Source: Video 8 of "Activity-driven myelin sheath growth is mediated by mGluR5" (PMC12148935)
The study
The authors use drugs, mutants, calcium imaging and light-driven stimulation of neurons in living zebrafish larvae to ask whether the glutamate receptor mGluR5 takes part in myelination by oligodendrocytes.

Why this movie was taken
It belongs to a set comparing wild-type and mutant larvae given either vehicle (DMSO) or CHPG, a drug that activates mGluR5. This larva is a grm5a−/− grm5b−/− double mutant, lacking both zebrafish mGluR5 genes, treated with CHPG. Larvae in these experiments were about 3 days old; CHPG was combined with the sodium channel blocker MS222 to lower network activity. Myelin carries membrane-tethered GCaMP7s (mbp:memGCaMP7s; grey, brighter when calcium rises), imaged in the dorsal spinal cord as stacks of ten planes at about 1 per second. Single panel, a small crop. This is the AQuA2 output version: coloured overlay marks pixels the software assigns to a calcium event. No clock or scale bar; playback interval of this clip is not stated.

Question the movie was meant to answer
What calcium activity, if any, is detected in the myelin of a mutant larva given CHPG, and where, how strong and how long is it?

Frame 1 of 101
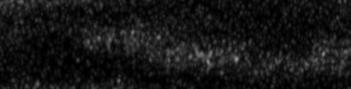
The myelin here is at rest: the mbp:memGCaMP7s signal is dim along a faint, broken band running lengthwise through the dorsal spinal cord, and the software marks no calcium event. The band is probably one or a few sheaths, though the signal is too weak to count them or find their ends. Single bright grains within it are near the noise and cannot be read as calcium microdomains.

Each oligodendrocyte sends out processes that wrap axons in membrane, and at about 3 days many of these sheaths are still growing. The reporter is tethered to that membrane, so it senses calcium close beneath it. In other zebrafish work, sheath calcium transients, some driven by neuronal activity, have been linked to sheath growth or retraction depending on their size and duration.

mGluR5 normally couples glutamate through Gq and phospholipase C to IP3, which releases calcium from the endoplasmic reticulum. CHPG should start that cascade directly, while MS222 blocks sodium channels and so limits glutamate release from firing axons. This larva lacks both mGluR5 genes, so CHPG has no intended target. Any event that follows would point to another calcium source, such as other receptors, channels or spontaneous release; silence would fit a need for mGluR5, but one larva cannot prove it.

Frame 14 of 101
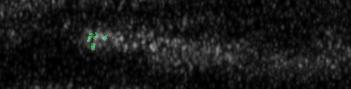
The mutant myelin now shows a detected calcium event, so mGluR5 is not required for every rise in this membrane. The software marks one tiny patch at the end of the brighter stretch of band by frame 10, and three separate patches within the same short region by frame 14.

The rise itself is already wider than the mark. Averaged over the end of the band, memGCaMP7s is about 55% above its level in the first frames, and the unmarked membrane farther along is up by 20 to 40%, most near the origin. The band beyond the active stretch does not change. Single grains flicker too much to show this, and the gaps between patches probably reflect the detection threshold rather than separate calcium sources.

A gradient falling away from one end suggests that calcium enters or is released first there and climbs more slowly along the sheath. Candidate sources are calcium channels, other Gq-coupled receptors, or spontaneous store release. Cultured rat oligodendrocytes without neurons make spontaneous transients through store-operated entry and store release (PMC7438061); the movie cannot say which acts here. The site could be a sheath end, since the signal barely rises just outside it.

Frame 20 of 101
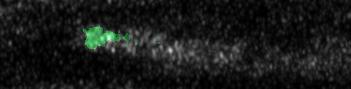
The calcium rise in this mutant myelin strengthens and spreads along the sheath, ahead of what the software marks. The upper and lower patches at the end of the band join by frame 16, the third connects at frame 17, and from then on a narrow marked tail advances while the origin broadens. This merging supports the earlier suspicion that the gaps reflected the detection threshold.

The memGCaMP7s signal averages about 50% above rest in the origin and in the next stretch through frames 15 to 20, about 30% farther along, and about 15% toward the far end, where nothing is marked. The tail is therefore where a sloping rise crosses threshold, not the true edge of the calcium signal.

A smooth gradient that climbs first at one end suggests that calcium is supplied there and spreads slowly against buffers and pumps, or that nearby stores or channels are recruited progressively. The membrane just outside the origin brightens far less, which fits a sheath end there. The trigger is unknown.

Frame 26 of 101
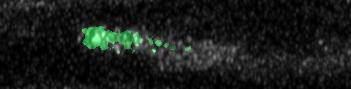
Calcium keeps rising along the mutant myelin as a broad, sloping signal, which the software picks up piece by piece. By frame 21 the thin tail has filled out into a second broad domain joined to the origin. Small separate sites are marked farther along: one is clear by frame 22, a more distant one by frame 24, and others between them by frame 25. The marked length at frame 26 is about two and a half times that at frame 20.

These sites look like jumps, but the unmarked membrane around and beyond them is brightening too. On average memGCaMP7s is about 60% above rest in the origin and block, 40% in the region of the separate sites and 35% toward the far end, which has no mark yet. The middle of the active stretch reaches half of its rise within only a few frames of frame 21. The chain of sites is therefore best read as the grains that cross threshold first, and it gives no good evidence that stores or channels fire one after another.

The marked sites follow the upper edge of the band, while its lower edge stays near rest, so probably one sheath is active beside a quieter one. The origin stays high, so supply there still keeps up with removal.

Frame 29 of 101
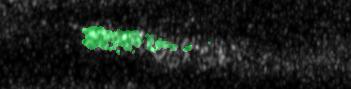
Calcium still climbs along the mutant myelin, and more of the membrane that was already rising crosses the detection threshold. From frame 27 the notch between the origin and the second domain closes from below, leaving one broad block by frame 29. Farther along, the separate sites enlarge and join into a nearly continuous strand by frames 28 to 29. The farthest patch stays where it was, with a single speck marked beyond it at frame 29.

The memGCaMP7s signal is now roughly 80% above rest in the origin and block, 60% along the strand and nearly 50% in the far stretch, although that stretch is almost unmarked. Sites that merge over such a continuous slope are parts of one spreading rise rather than independent flickers, and supply still exceeds removal. This does not separate diffusion from progressive opening of stores or channels.

A narrow gap between block and strand persists in the mark, probably weakly labelled membrane. The lower edge of the band alongside the strand stays near rest, which fits a neighbouring sheath that is not taking part.

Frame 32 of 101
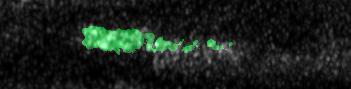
The calcium rise reaches detection at the far end of the active stretch of mutant myelin. The speck marked at frame 29 persists at frame 30, gains a neighbour, and the two fuse into a solid patch by frame 31; a smaller site beyond it is marked from frame 31. The marked event is now a quarter to a third longer.

The far membrane did not switch on at that moment. Its memGCaMP7s signal passed half of its rise near frame 26 and now stands about 70% above rest, as high as the origin and block. Calcium thus climbed slowly along the sheath over about 14 frames from one end to the other, and the pause and jump in the mark come from the detection threshold. Just beyond the far end the signal is up by less than 20%, so the rise is bounded there, as a sheath end would bound it.

The origin stays fully marked and its last holes close, so calcium there has not begun to clear. The gap between block and strand has nearly closed by frame 32, which favours weak labelling over a border between sheaths. The lower edge of the band remains close to rest.

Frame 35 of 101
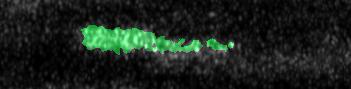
Calcium in the mutant myelin is levelling off along the whole active stretch, so supply and removal are coming into balance. The event stops lengthening; the older far patch joins the strand at frame 33, and block and strand become one continuous domain by frame 35 apart from a tiny unmarked hole. This further favours weak labelling over a border between sheaths. The leading patch extends toward the small site ahead of it, which holds its place.

The memGCaMP7s signal is now about 80% above rest in the origin and block and about 60% in the strand and far stretch, so the early slope from the origin has flattened. One gap, between strand and leading patch, persists. The membrane there is dim and brightens little so far, so its continuity is not shown.

The origin has now stayed marked for about 25 frames. If frames are successive stacks, that is roughly 25 seconds, which suggests sustained entry or repeated store release, or slow clearance, rather than one brief channel opening. Without mGluR5, some other source must maintain it.

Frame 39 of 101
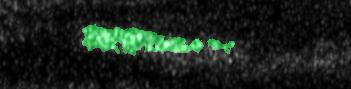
The calcium rise in the mutant myelin has reached a plateau in length: supply and removal now look nearly balanced, with the far end holding its place through frame 39. The leading patch reaches the small site ahead of it and is clearly fused with it by frame 38, while the strand behind thickens as its upper notch largely fills. This late infill supports one spreading rise within each part, though the gap between strand and leading patch narrows without closing, so their continuity remains unproven.

The oldest part shows a small opposite change. From frame 36 a notch reopens along the lower edge, near where origin and second domain merged, and persists in shifting form to frame 39. Calcium there may be starting to fall as pumps and buffers catch up with supply, but dim membrane hovering at the detection threshold would look the same. The rest of the origin stays marked, so general clearance has not begun.

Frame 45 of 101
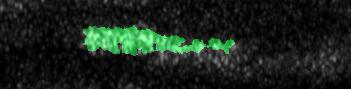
The calcium rise in the mutant myelin holds its plateau, and this is its highest point: the event keeps both ends and reaches its largest marked area at frame 45, with memGCaMP7s averaging about 80% above rest along the whole stretch and over 90% in the block. Supply and removal are roughly matched. The origin has now stayed marked for about 35 frames, near 35 seconds if each frame is one stack. That favours sustained entry or repeated store release, or slow clearance, and none of these can depend on mGluR5 here.

The notch on the lower edge near the origin persists without widening, and its membrane is as bright as the rest of the plateau. This weakens my suggestion that clearance was starting there. In the strand, a shallow upper notch near the far end deepens from frame 41 and remains, a loss too small to call a decline.

The gap to the leading patch closes at frames 41 and 45, and its membrane has brightened by about 40%, which supports one continuous rise through dim membrane. The lower edge of the band remains close to rest, so the neighbouring myelin is not visibly involved.

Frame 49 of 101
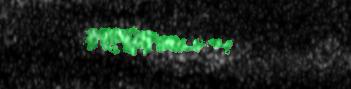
The calcium rise in the mutant myelin begins to decline at the origin, where removal by pumps and buffers now outpaces supply. The origin's end draws back a little, and a dent in its lower margin at frame 46 deepens into a slit by frame 48 that persists at frame 49. Its memGCaMP7s signal falls from about 80% above rest to just over 60%.

The block and strand remain at roughly 80%, so the changes there, a wider lower notch and a deeper upper notch in the strand, are small shifts around the detection threshold. The far stretch slips only slightly, and the tip of the leading patch thins. The decline therefore starts where the rise began, instead of everywhere at once.

The gap to the leading patch stays closed through frame 47, then reopens, so continuity is supported but this membrane sits near threshold. The lower edge of the band remains unmarked.

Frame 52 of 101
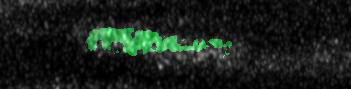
Calcium in the mutant myelin is now more convincingly falling at the origin, while the middle of the active stretch still holds most of its rise. Near the origin, the bit of lower margin between slit and notch is lost by frame 51, and a small hole in the block grows and opens onto the upper edge by frame 52. The memGCaMP7s signal in the origin is down to about 50% above rest, against about 80% in the block, 70% in the strand and 60% in the far stretch.

The strand's upper notch widens back toward the block, leaving only a thin lower strip. This large loss of mark comes with a small loss of brightness, so it reflects dim membrane near the detection threshold more than rapid clearance. The first membrane to rise is thus the first to fall, as expected if supply fades there first or removal is strongest there.

The gap to the leading patch is bridged at frames 50 and 51, then reopens, which again supports one continuous rise. The origin remains mostly marked after about 40 frames, so clearance is slow.

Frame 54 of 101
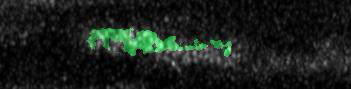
Calcium falls only slowly across the active mutant myelin, and the origin stays the lowest part. Near the origin, the slit and notch along the lower margin widen, so the tongue of marked membrane between them thins, and the upper notch between origin and second domain deepens. The strand loses its upper peak by frame 54, leaving a thin strip. The exposed membrane in the notches and along the strand is still about half again as bright as at rest, so it has slid just below threshold and has not cleared.

At the leading tip, a site beside it, barely marked at frame 52, is solid at frame 53 and fuses with the tip by frame 54. The memGCaMP7s signal at this site does not rise with the mark, so this is probably dim membrane crossing threshold, not late opening of a local store or channel. The gap to the strand stays open in the mark.

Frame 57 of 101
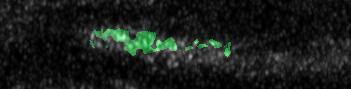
Calcium keeps falling slowly in the mutant myelin, while the marked event breaks up much faster. The tongue of marked membrane at the origin thins at frame 55, shrinks to a remnant at frame 56 and is gone by frame 57; the lower part of the active end is reduced to specks, so the origin keeps only its upper half. Its memGCaMP7s signal is still nearly 50% above rest.

The strand breaks away from the block and into small islands by frame 57, while the leading tip separates from its patch by frame 56 but stays marked. Strand and far stretch nevertheless remain about 60% above rest on average, including the membrane between the islands. The islands are therefore the grains that stay above threshold longest, and they are poor evidence for small local sources that outlast their surroundings.

The block is still highest, about three quarters above rest, and keeps most of its marked width after about 47 frames. Clearance is gradual and is most advanced at the origin.

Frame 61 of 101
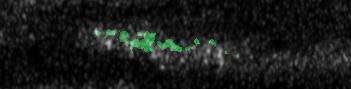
Calcium is falling along the whole active stretch of mutant myelin, so removal by pumps and buffers outpaces supply, but much of the rise remains. The origin's upper half thins and breaks into a row of small sites by frames 59 to 61, while its lower specks disappear. The block loses its link to the next segment by frame 59, then its upper corner hollows out, and by frame 61 its lower lobe is gone. The leading tip shrinks sharply at frame 59 and is barely a speck by frame 61.

The marked area more than halves in this interval, yet memGCaMP7s averages about 40% above rest in the origin, 70% in the block and 60% in the strand and far stretch. The membrane that has lost its mark is still about half again as bright as at rest. The breakup therefore exaggerates the clearance, and a strand site that fades and returns at frame 61 is probably flickering around threshold.

The last well-marked membrane lies in the block, where the signal is highest, so it need not mark a source. The marked event has lasted about 51 frames without mGluR5.

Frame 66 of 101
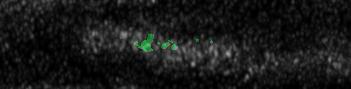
The software now loses the calcium event at the origin and marks only a core midway along plus scattered remnants, but calcium in this mutant myelin has not returned to rest. The small sites at the origin's end fade through frames 62 to 64, and the rounder site beside them thins to stipple at frame 64; all are unmarked by frame 65. Toward the far end, the leading speck is gone by frame 62, the strand shrinks to fragments, and the outlying sites dwindle to specks.

The memGCaMP7s signal is still nearly 30% above rest in the origin and 40 to 50% above it through the block, strand and far stretch. The whole sheath segment is thus clearing slowly and together, with the origin ahead, and the shrinking core reflects the threshold more than the shape of the calcium signal.

The first membrane to rise is the lowest now, which fits supply ending first at the origin, or stronger removal there, with calcium draining more slowly along the rest of the sheath. The origin was marked for roughly 55 frames, a long rise sustained without mGluR5.

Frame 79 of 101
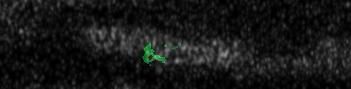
Calcium in this mutant myelin goes on clearing slowly from the first rise: between frames 67 and 79 the origin comes back to within about 15% of rest, while the block, strand and far stretch still sit 35 to 40% above it. Removal outpaces supply throughout, most completely where the rise began.

The marked core behaves differently from the signal. It shrinks to one compact patch by frames 68 to 70, while the outlying strand sites fade to specks. From frame 73 the patch grows toward the lower edge of the band, and by frame 79 it sends a thin arm along that edge, away from the origin. The memGCaMP7s signal within it does not rise with this growth: it brightens briefly at frames 72 and 75, then by frames 77 to 79 is dimmer than it was ten frames earlier and no brighter than the unmarked band around it. The lower strip of membrane under the arm is also still near rest.

The growth of the mark is therefore not good evidence of renewed calcium entry or store release. It more likely comes from how the software assigns near-threshold pixels across neighbouring frames.

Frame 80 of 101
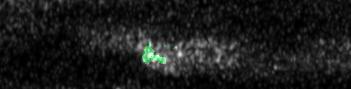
A second, much faster calcium event starts in this myelin, and most of it lies outside the mark. Between frames 79 and 80 memGCaMP7s more than doubles along a narrow strip on the lower edge of the band, running from the core away from the origin. The jump is roughly threefold near the core and fades to about a third above its previous level toward the far end. This strip had stayed close to rest all through the first rise. The core and arm light up within it, the hole seen at frame 79 closes, and the unmarked membrane below and beyond them brightens as well.

A focus shift is unlikely, because the origin and the more distant band do not brighten, and the change is far larger than the frame-to-frame flicker.

Calcium therefore enters or is released along this strip within one frame, which suggests brief opening of many channels or near-simultaneous store release, unlike the slow climb before it. The separate path and speed favour a neighbouring sheath, though another part of the same sheath or cell cannot be excluded. The event occurs without mGluR5 and with MS222 present, so it need not be driven by axonal firing; in spinal cord cultures, blocking firing with tetrodotoxin did not change the frequency of oligodendrocyte calcium events (PMC11151195).

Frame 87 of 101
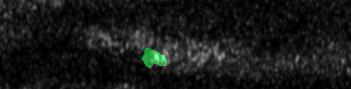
The second calcium event in the mutant myelin is already clearing, although its mark keeps growing. The memGCaMP7s signal in the lower strip stays about twice its earlier level at frames 81 and 82, drops to about 1.5 times by frames 83 to 85 and to about 1.2 times by frame 87. This is a steep rise followed by a decay over a few frames, as expected when a brief supply ends and pumps and buffers take over; the reporter's own decay sets a lower limit. The origin shows no second rise.

The marked domain meanwhile fills the angle between core and arm and becomes one compact block along the lower edge. Its thin upper projection fades by frame 86 and is gone at frame 87, and the last strand specks have disappeared. Because the membrane beneath is dimming, this filling is not consolidation of calcium, and the sharp limit of the mark is not the limit of the event, which extended well along the unmarked strip.

The short life of this transient beside the slow first rise further favours a different source, probably a neighbouring sheath.

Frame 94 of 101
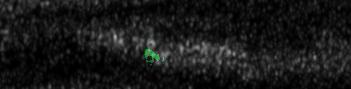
The second calcium event in this mutant myelin has largely cleared, and the mark now catches up with that decline. The memGCaMP7s signal in the lower strip is only 10 to 30% above its level before the event through frames 88 to 93, and about 10% at frame 94, so pumps and buffers had removed most of the calcium before the marked domain began to shrink.

The domain holds its size through frame 90, then the angle between core and arm reopens at frame 91, the arm thins to a stippled remnant at frame 93, and by frame 94 it is almost gone. The core narrows as well, and a hole opens in its lower part. This order of loss follows the detection threshold and says little about where the source lay.

The first rise is also still draining: the origin is at rest, while the block, strand and far stretch remain 20 to 35% above their first-frame level. Slow and fast clearance thus occur side by side in neighbouring myelin.

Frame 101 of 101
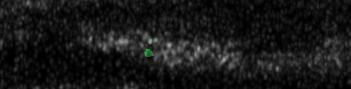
Calcium in the mutant myelin is close to rest by the end of the recording. The lower strip is within about 10% of its level before the fast event, the origin is back to its starting level, and the rest of the active stretch keeps a residue of 20 to 30%, so clearance of the slow rise is not quite complete there.

The core's mark loses its lower part at frame 95 and the last of the arm by frame 97, then holds as a compact, rounded patch to frame 101. The membrane within it is on average no brighter than the unmarked band around it, so this leftover is not evidence for a persisting local source. The brightening at frame 100 is gone a frame later.

Overall, this myelin shows two kinds of calcium activity without mGluR5: a slow rise along one stretch that lasts over 60 frames, and a fast transient in an adjacent strip that is mostly gone within about ten. Whether CHPG changed the frequency, size or duration of either can only be judged against vehicle-treated mutants and wild types.

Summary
Oligodendrocyte myelin handles calcium locally: entry or store release raises it beneath the membrane, while pumps and buffers limit its spread and clear it. Membrane-tethered GCaMP7s reports this balance. In this double mutant given CHPG, the myelin shows two calcium events. The first is slow. From about frame 10 the signal climbs at one end of a stretch of band and then smoothly along it, reaching half of its rise at about frame 12 at the origin and 26 at the far end. It plateaus at roughly 80% above rest around frames 36 to 49, falls first at the origin, and drains over the following 30 or more frames. The software's mark follows with jumps, islands and a shrinking core that mostly reflect its detection threshold. The second event is fast. Between frames 79 and 80 the signal more than doubles along a narrow strip on the lower edge of the band, roughly threefold near its brightest end, and it is mostly gone within about ten frames. The mark covers only part of this strip. The calcium sources are unknown.

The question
Calcium activity is detected in mutant myelin given CHPG, so such rises do not require mGluR5. Where: a slow event fills one stretch with fairly sharp ends, as a single sheath would, and a fast event runs along an adjacent strip that the slow one barely touched. How strong: about 80% over rest at the slow plateau, and a jump of about 130% in the fast strip, both averaged over many grains without background subtraction. How long: the slow event is marked at the origin for about 55 frames and stays above rest longer; the fast one decays with a time constant near four frames. If each frame is one stack, frames are roughly seconds. Marks after about frame 66 do not report the signal faithfully. In the companion clips, a vehicle-treated mutant also shows a slow event spreading from one end, while a CHPG-treated wild type lights up brightly along its band within about five frames. One clip per condition cannot show whether CHPG had any effect; that needs event counts across larvae.

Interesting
First, a fast transient at frame 80 is largely missed by the software, which attaches a small part of it to the slow event. Confidence in the transient is high; confidence that it is a neighbouring sheath is moderate. Sparse single-cell labelling would settle which membrane carries it.

Second, the slow rise takes about 14 frames to pass along the stretch and then falls first where it began. Diffusion from one end or progressive opening of stores or channels could do this; confidence in the order is moderate and in the cause low. A calcium-insensitive membrane marker, then block of IP3 receptors, ryanodine receptors or store-operated entry, would test it. Neuron-free rat oligodendrocytes make transients through store-operated entry and store release (PMC7438061).

Third, both events occur with MS222 present. In spinal cord cultures tetrodotoxin did not change the frequency of oligodendrocyte calcium events (PMC11151195), so intrinsic sources are plausible here. Imaging axonal and myelin calcium together would show whether any residual firing precedes either event.

